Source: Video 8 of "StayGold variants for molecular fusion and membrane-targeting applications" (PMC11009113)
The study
The authors engineer monomeric and tandem-dimer versions of the green fluorescent protein StayGold and test them as tags for proteins and membranes in long, fast live-cell imaging.

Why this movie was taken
It is part of the filamentous actin (F-actin) imaging, with drugs added during continuous filming. COS-7 cells express one of two F-actin probes, shown in grey: F-tractin=mStayGold (top row; spelled "F-traction" on the label) or mStayGold(c4)=UtrCH, the utrophin calponin homology domain (bottom row). Left column: 1 µM cytochalasin D, which caps filament plus ends. Right column: 2 µM latrunculin A, which sequesters monomeric actin. The first frame carries no drug label and the last one does; the exact time of addition is not stated. Each panel is a single confocal plane nearest the cell bottom, taken by spinning-disk super-resolution microscopy with deconvolution, at 2.41 frames per second for 13.82 min. Clock is min:s. No scale bar is visible in the frames supplied.

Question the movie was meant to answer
Does F-actin organization near the cell bottom change after each drug, and if so how, when and in which structures?

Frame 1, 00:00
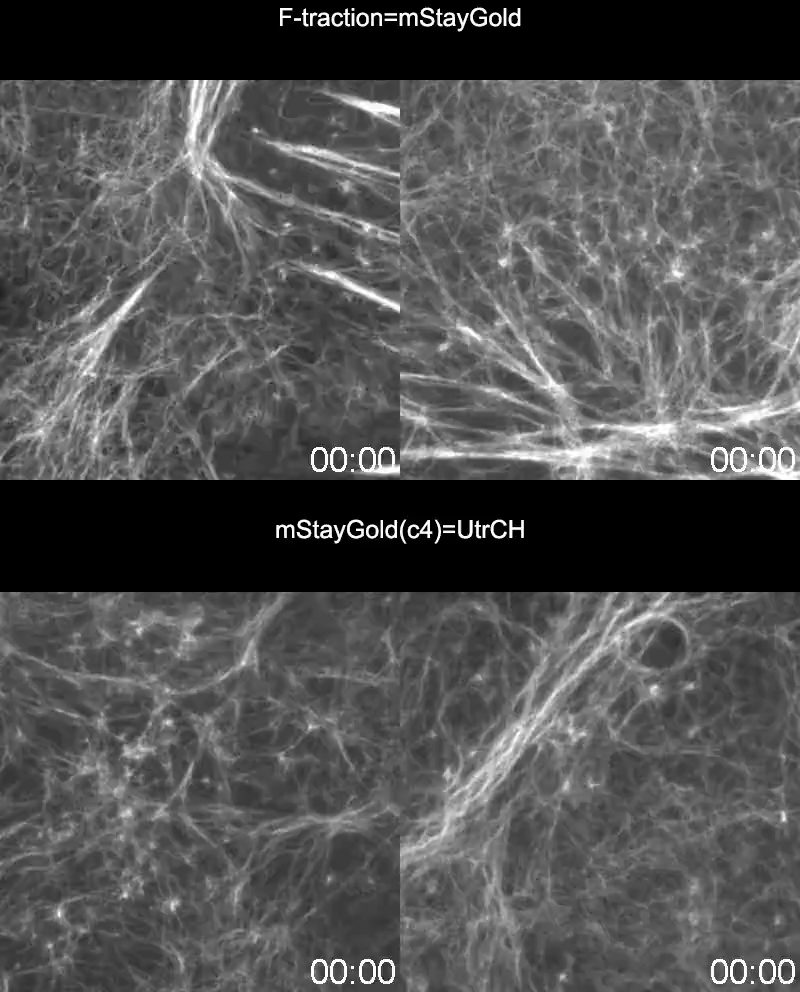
These COS-7 cells have an actin cortex at their base, where filaments are continually built and dismantled. Monomers join mainly at plus ends, older filaments are severed and depolymerised, and crosslinkers and myosin II gather some filaments into contractile bundles. Both probes, F-tractin and UtrCH, bind along filaments, so signal reports local filament density rather than monomer.

Without a drug label yet, all four fields show an intact, polymer-rich network, which serves as each one's baseline. A fine mesh of filaments spans most of the cortex, with small bright foci that are probably dense actin nodes or endocytic patches; one frame cannot separate these. Thick bundles cross or border the mesh. In the F-tractin cells, some are straight and tapered, as expected of stress fibres anchored at adhesions, while others fan out from a heavy cable. The UtrCH cells have curved bundles in one field and a multistranded cable beside an actin ring in the other.

Cytochalasin D should block growth at plus ends, and latrunculin A should starve assembly of monomer. The test is which structures depend on rapid turnover: probably the mesh more than the crosslinked bundles. Because starting architecture differs, each field is best compared with itself.

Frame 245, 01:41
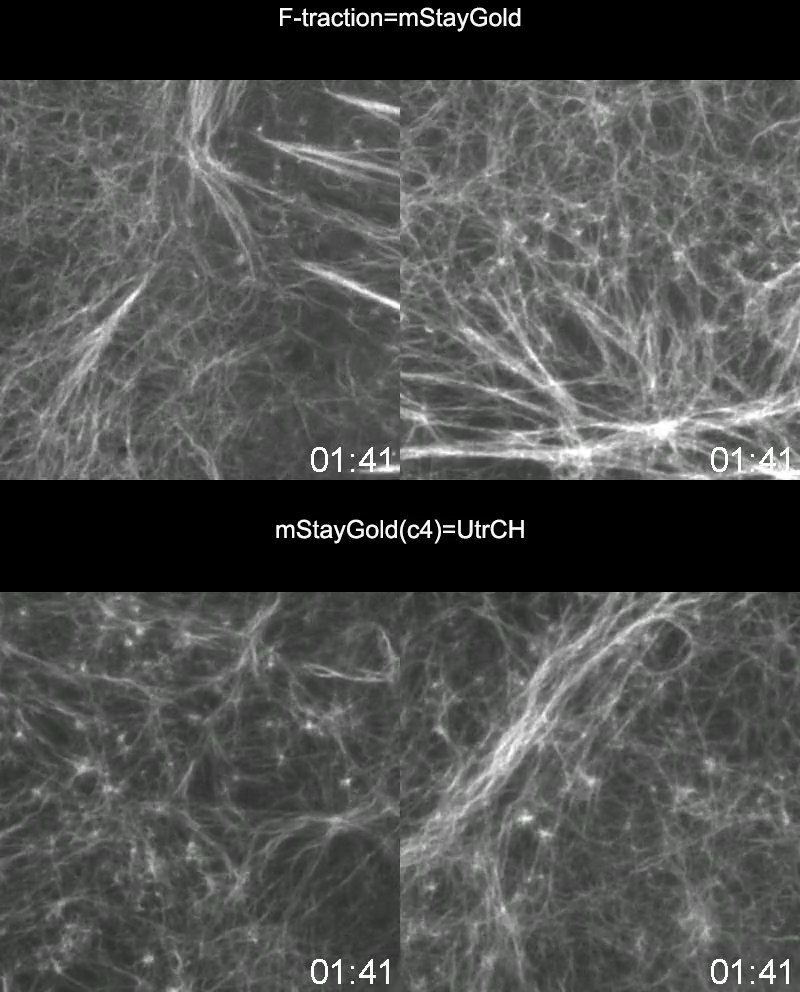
All four fields are still unlabelled for drug, and the cells are showing their ordinary turnover: the cortex rebuilds continually while its overall architecture holds. Individual mesh filaments can rarely be matched across the 101 s, yet the mesh stays well populated, so assembly roughly balances disassembly and monomer supply is probably intact. Many small foci also appear, vanish or shift within tens of seconds, which fits transient actin nodes or endocytic patches better than fixed structures.

Bundles last longer but also remodel. In the F-tractin cell destined for cytochalasin, the tapered stress fibres persist, while the cable above the hub dims and its rightward branch thins; another branch straightens and extends downward, perhaps because myosin is redistributing tension. In the UtrCH cells, the thick cable's strands rearrange and the adjacent ring becomes smaller and fainter, while a hairpin-shaped bundle strengthens in the other field. Because such local losses occur amid continued renewal, they are not evidence of drug action.

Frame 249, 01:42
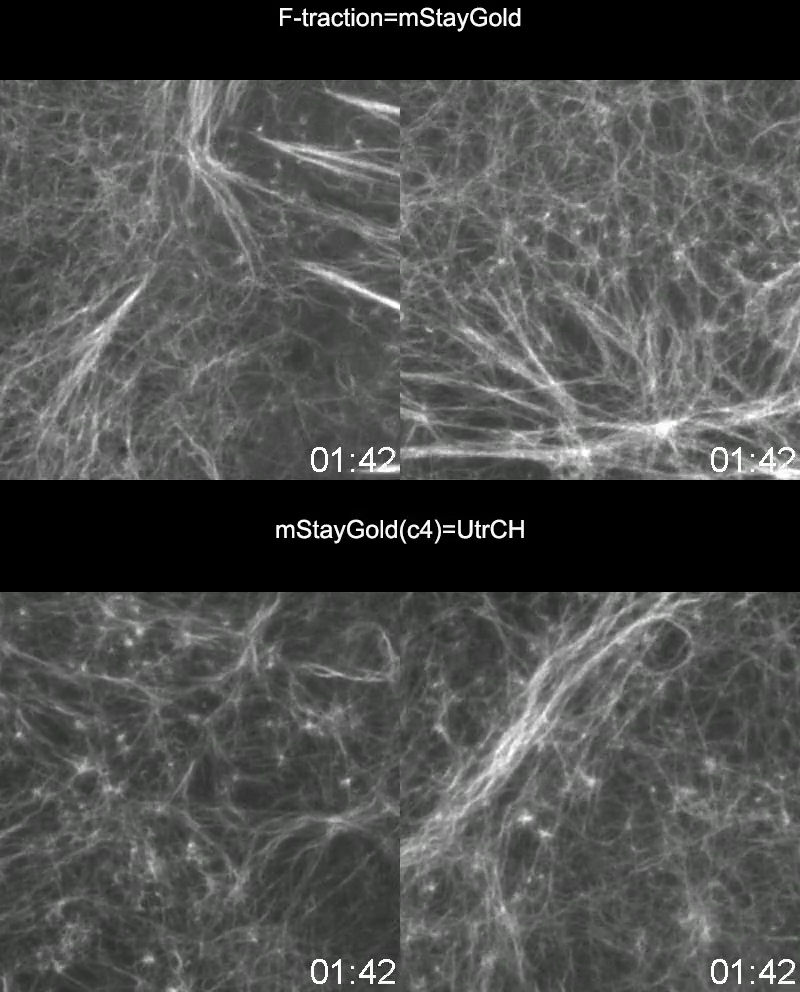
The actin architecture does not visibly change in any of the four fields over this one second, and none yet carries a drug label. Even in the fine mesh, most filaments and junctions can be matched one-to-one, whereas across the previous 101 s they rarely could. Mesh remodelling in these cells is therefore slow relative to a second but extensive within about a minute and a half, fitting continual growth, severing and depolymerisation rather than abrupt collapse.

In the F-tractin cell destined for latrunculin, the mesh and several small foci look slightly fainter, but the foci keep their places and the fanned bundles still converge on the same dense nodes. A small focus shift or frame-to-frame flicker could explain this, so it is not evidence of filament loss. The stress fibres and the UtrCH cable and ring also hold, leaving this as a close-spaced baseline.

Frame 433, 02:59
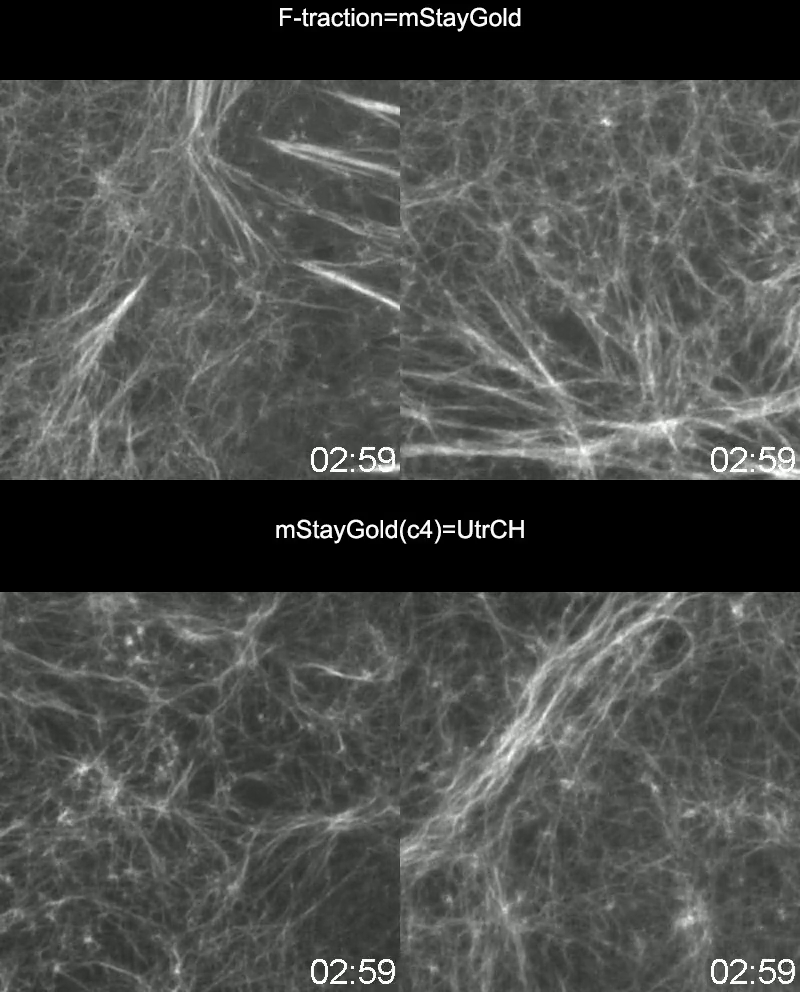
All four cells are still in undrugged turnover, with no drug label over these 77 s, but turnover now shows as local bursts of assembly. In the F-tractin cell destined for latrunculin, a cluster of foci builds within the mesh from about 01:56, condenses by 02:34, then fades to a small ring-like patch by 02:59. This probably reflects a short-lived burst of branched nucleation, perhaps at endocytic membrane, followed by disassembly. The whole field also dims after 02:34, which may be focus, so only the cluster's change of form is secure.

The UtrCH cells show similar local exchange: many foci disappear, a star-shaped node gains radiating filaments, and the hairpin's loop frays into mesh while its straight arm survives. The cable's strands loosen but hold, and the ring remains, less sharply closed. Stress fibres barely move, supporting slower exchange in anchored, crosslinked bundles than in mesh.

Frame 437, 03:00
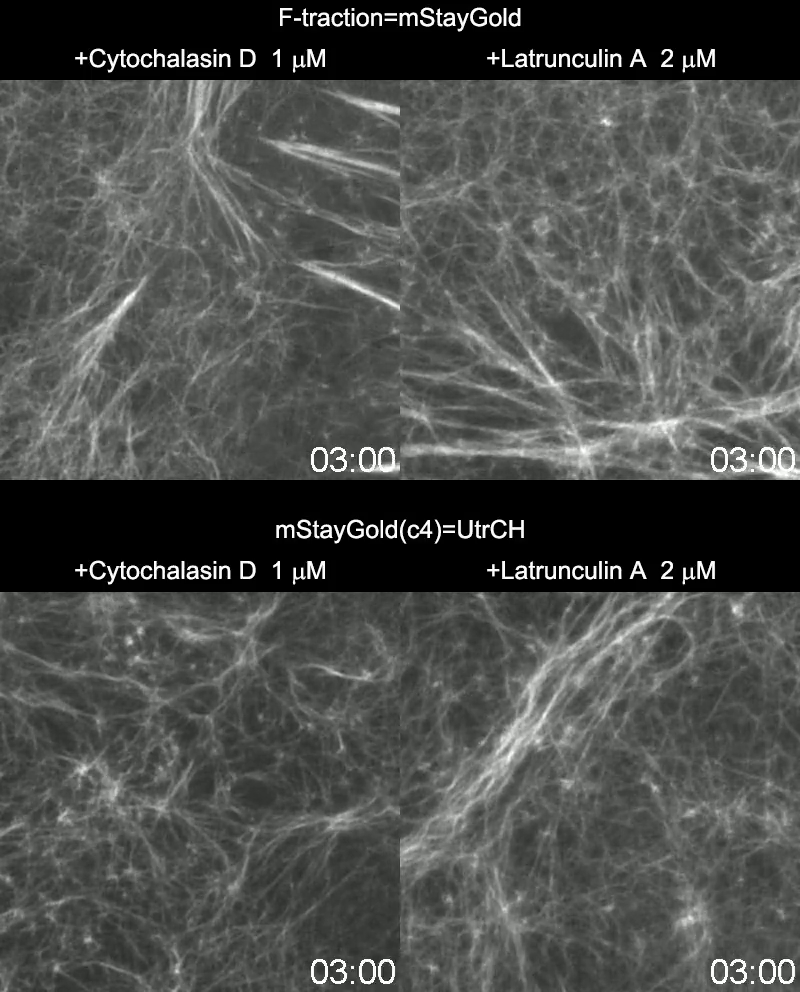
The drugs are now nominally on the cells, as all four fields gain their labels between 02:59 and 03:00, but the actin has not yet responded. Mesh filaments, foci, stress fibres, the fanned bundles and the UtrCH cable with its ring can be matched almost one-to-one across this second, just as they could across a single second before the drugs.

That is expected even if the drugs arrive at once. Both must mix into the medium and cross the membrane. Cytochalasin D must then occupy plus ends, and latrunculin A must bind enough monomer to slow assembly. Neither primarily works by cutting existing filaments, so visible loss should probably wait for severing and depolymerisation, which remodelled this mesh over tens of seconds. The cells also keep their places across this second, but so short a step cannot show whether drug has reached them, so 03:00 is only a nominal time zero.

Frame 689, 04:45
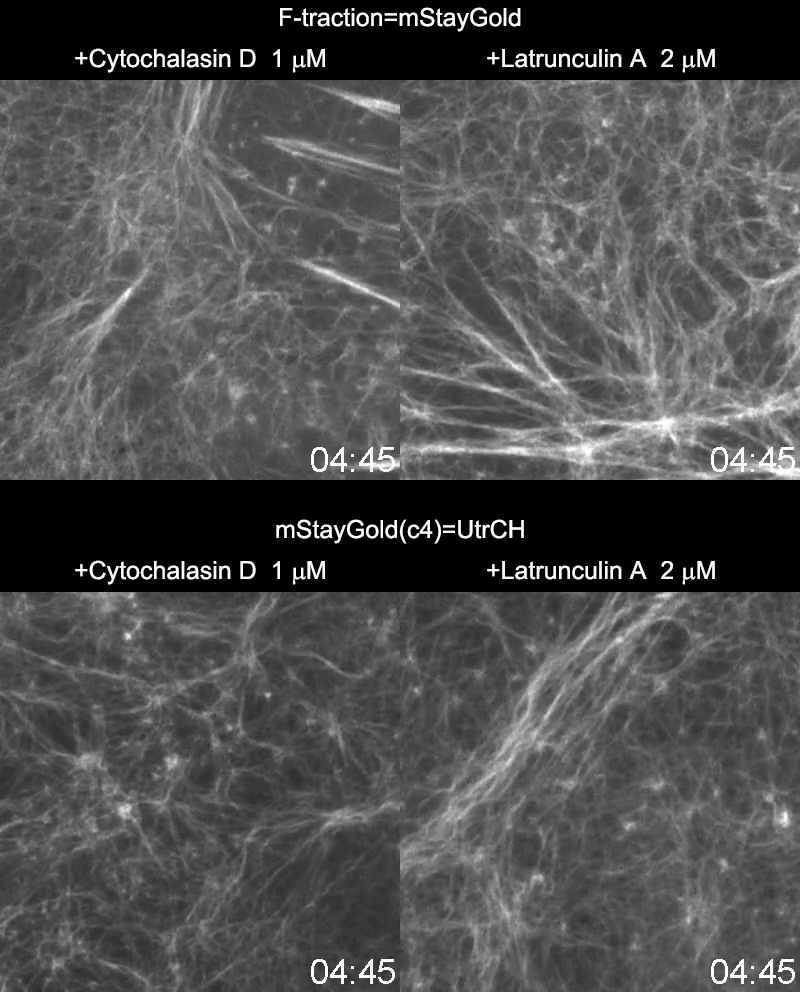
Within 105 s of the drug labels, cytochalasin begins to slow actin turnover, while latrunculin has not yet clearly changed it. All four fields first slide in different directions between about 03:01 and 03:15, by up to 2% of the field width, then partly creep back. Every part of a field moves together, so this is not contraction; it fits medium being added to the dish, and supports addition close to 03:00.

In the cytochalasin-treated F-tractin cell, the fan and the lower tapered bundle thin, while short, curled filaments and small foci build up beneath them from about 03:52. This mesh now keeps more of its pattern from one 25-second step to the next than it did before drug, as expected if capped plus ends exchange less. In the UtrCH cell, the star-shaped node gives way to compact clumps and the curved bundle near the upper edge thins, although foci also came and went before drug.

Under latrunculin, the F-tractin cell opens a gap beside its fan by 04:10, and foci regather in its mesh. Its mesh and bundles brighten together only to the level they had before the dimming after 02:34, so no bundling need be inferred. The UtrCH cell keeps mesh, cable and ring, with scattered foci.

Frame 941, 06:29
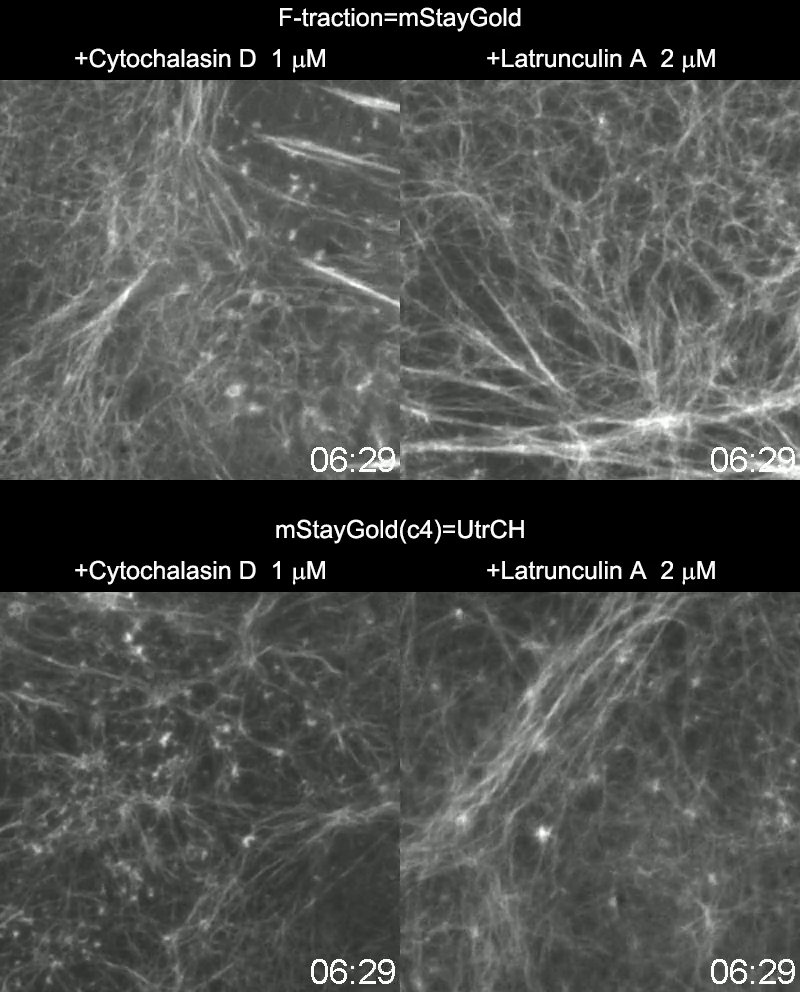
The two drugs now push the actin in different directions. In both cytochalasin-treated cells, F-actin gathers into compact foci. The UtrCH cell fills with bright puncta from about 05:38, their number rising by nearly half by 06:29, while its long mesh filaments shorten and gaps open. In the F-tractin cell, foci nearly double, multiplying between the stress fibres, and a clump below the fan persists. This sustained build-up goes beyond the earlier come-and-go foci; capped, severed filaments are probably being drawn together by myosin and crosslinkers. Both networks also hold their pattern longer than before drug, so turnover is slowing. The anchored stress fibres still hold.

Under latrunculin, there is no such gathering. The F-tractin cell's fan and mesh lose contrast together after about 06:05, which fits focus or brightness better than selective loss of fine filaments. A cluster of foci flares until 05:55 and then disperses, so some local assembly probably continues. In the UtrCH cell, mesh fades, the ring opens and cable strands separate, although one star-shaped focus forms by 05:55 and lasts.

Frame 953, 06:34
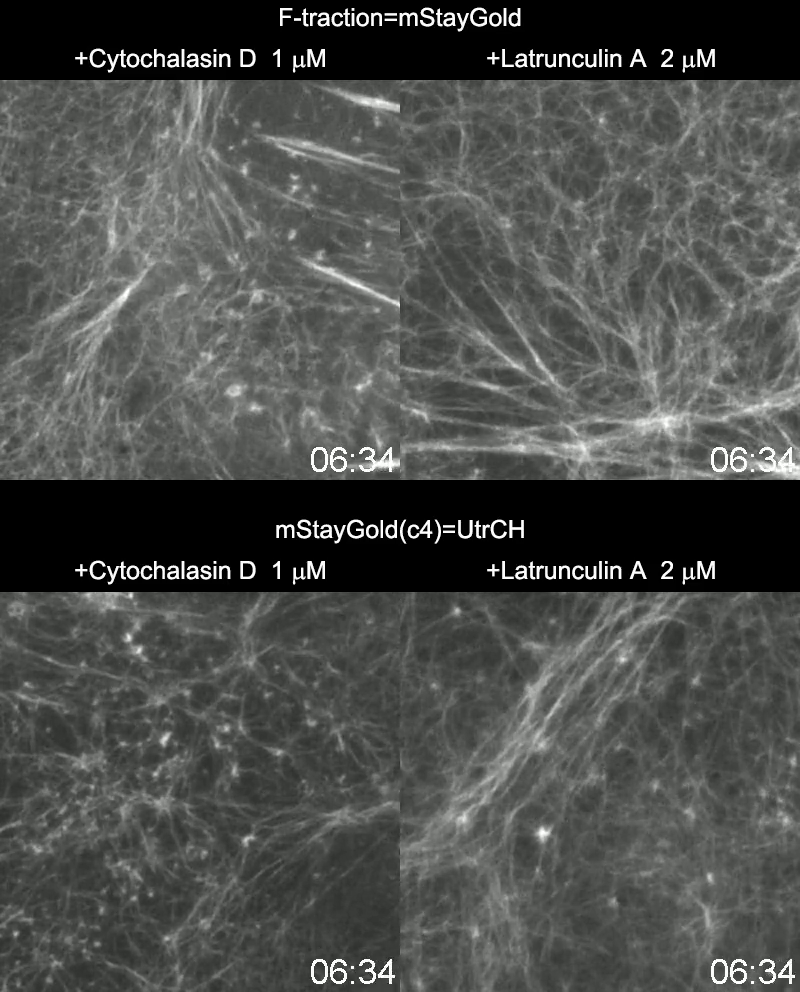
The actin architecture does not visibly change over these five seconds in any of the four cells, so both drug responses are still advancing gradually, by slow net loss and regrouping, rather than by sudden rupture. In the cytochalasin-treated cells, the foci between the stress fibres and the puncta scattered through the UtrCH network keep their places almost one-to-one. Freely diffusing fragments would have scattered in this time, so these clumps are probably still tethered to the membrane or the remaining filaments. The stress fibres neither recoil nor break, which suggests their anchorage holds.

Under latrunculin, the fanned bundles still converge on the basal node, and the UtrCH cable and its nearby star-shaped focus persist. The F-tractin mesh looks slightly fainter at 06:34, but the whole field dims together within a second, which fits focus or brightness flicker better than depolymerisation.

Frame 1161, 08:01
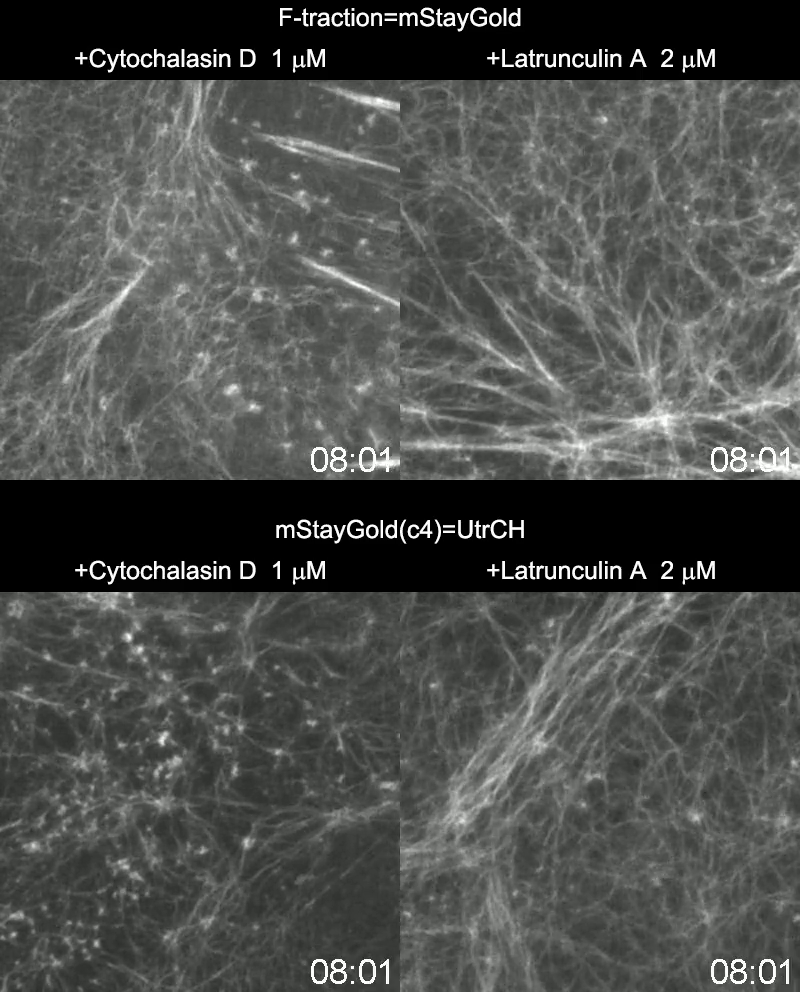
The two drugs continue to separate: cytochalasin gathers actin into lasting clumps, while the latrunculin-treated networks keep remodelling without clumping. In the cytochalasin-treated UtrCH cell, puncta brighten, cluster and become about half as numerous again, as the filaments between them thin. Many keep their places, so these are probably stable aggregates of capped filaments rather than endocytic patches. In the F-tractin cell, foci between the stress fibres persist and finer strands fade, but the anchored fibres hold.

Under latrunculin, the F-tractin mesh rearranges around lasting gaps, and its strands still converge on the basal node. Mesh and bundles keep the same contrast relative to each other as before drug, so fine filaments are not yet being lost selectively; enough monomer probably remains to replace them. In the UtrCH cell, the star-shaped focus weakens from about 06:49 and has merged into the mesh by about 07:25, but other foci remain almost as numerous, so this is local turnover rather than a general failure of nucleation. Its cable persists with strands splayed, and long mesh filaments are clearly visible again by 07:46, so the mesh fading I noted earlier was not sustained loss and may partly have been focus.

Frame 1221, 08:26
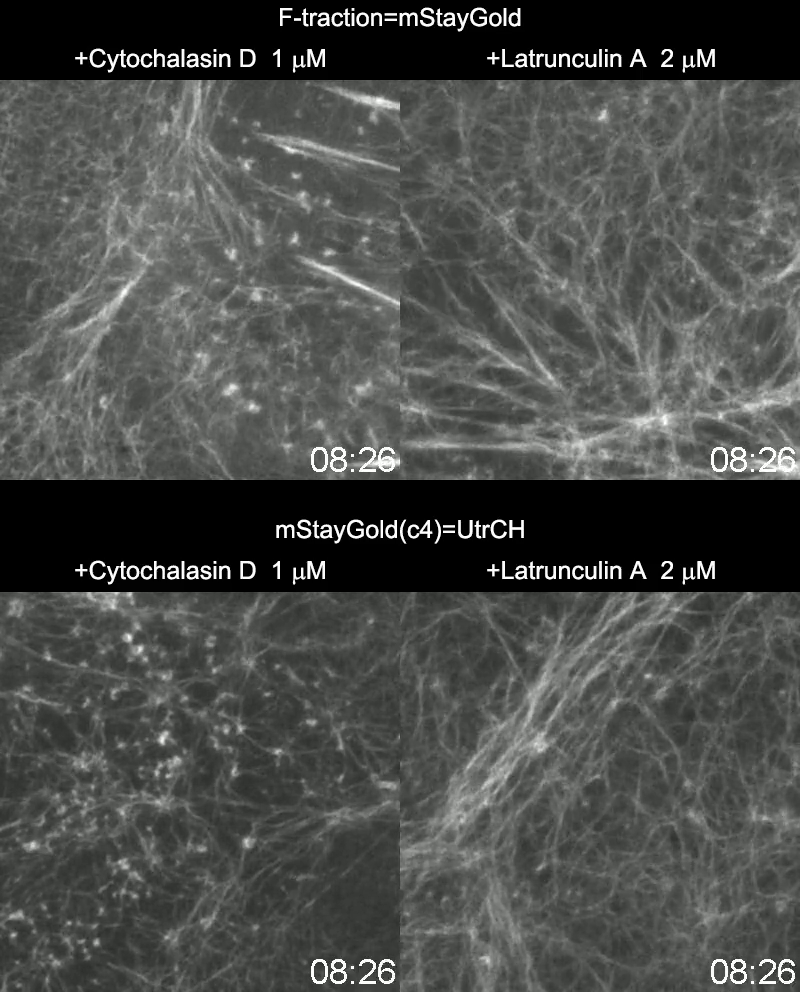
The cytochalasin response continues unchanged over these 25 seconds, while the latrunculin-treated UtrCH cell begins to lose its foci. In both cytochalasin-treated cells, most foci keep their places and the stress fibres hold, so the clumps now exchange or move much more slowly than the pre-drug foci did. This supports tethered aggregates, though stable position alone cannot show that their filaments are capped.

Under latrunculin, the F-tractin fan still converges on its basal node, but its straightest bundle loses definition along its outer part and one focus in the upper mesh enlarges by 08:26. Some filament assembly or gathering therefore probably persists despite monomer sequestration. The field's dimming to 08:21 and partial recovery by 08:26 fits focus or brightness variation better than depolymerisation. In the UtrCH cell, foci drop by about a quarter: the bright node at the cable's lower end fades and a neighbouring mesh focus weakens, though another appears below the cable. This may be the first sign that scarce monomer is limiting nucleation. The splayed cable itself persists, consistent with slow subunit exchange in crosslinked bundles.

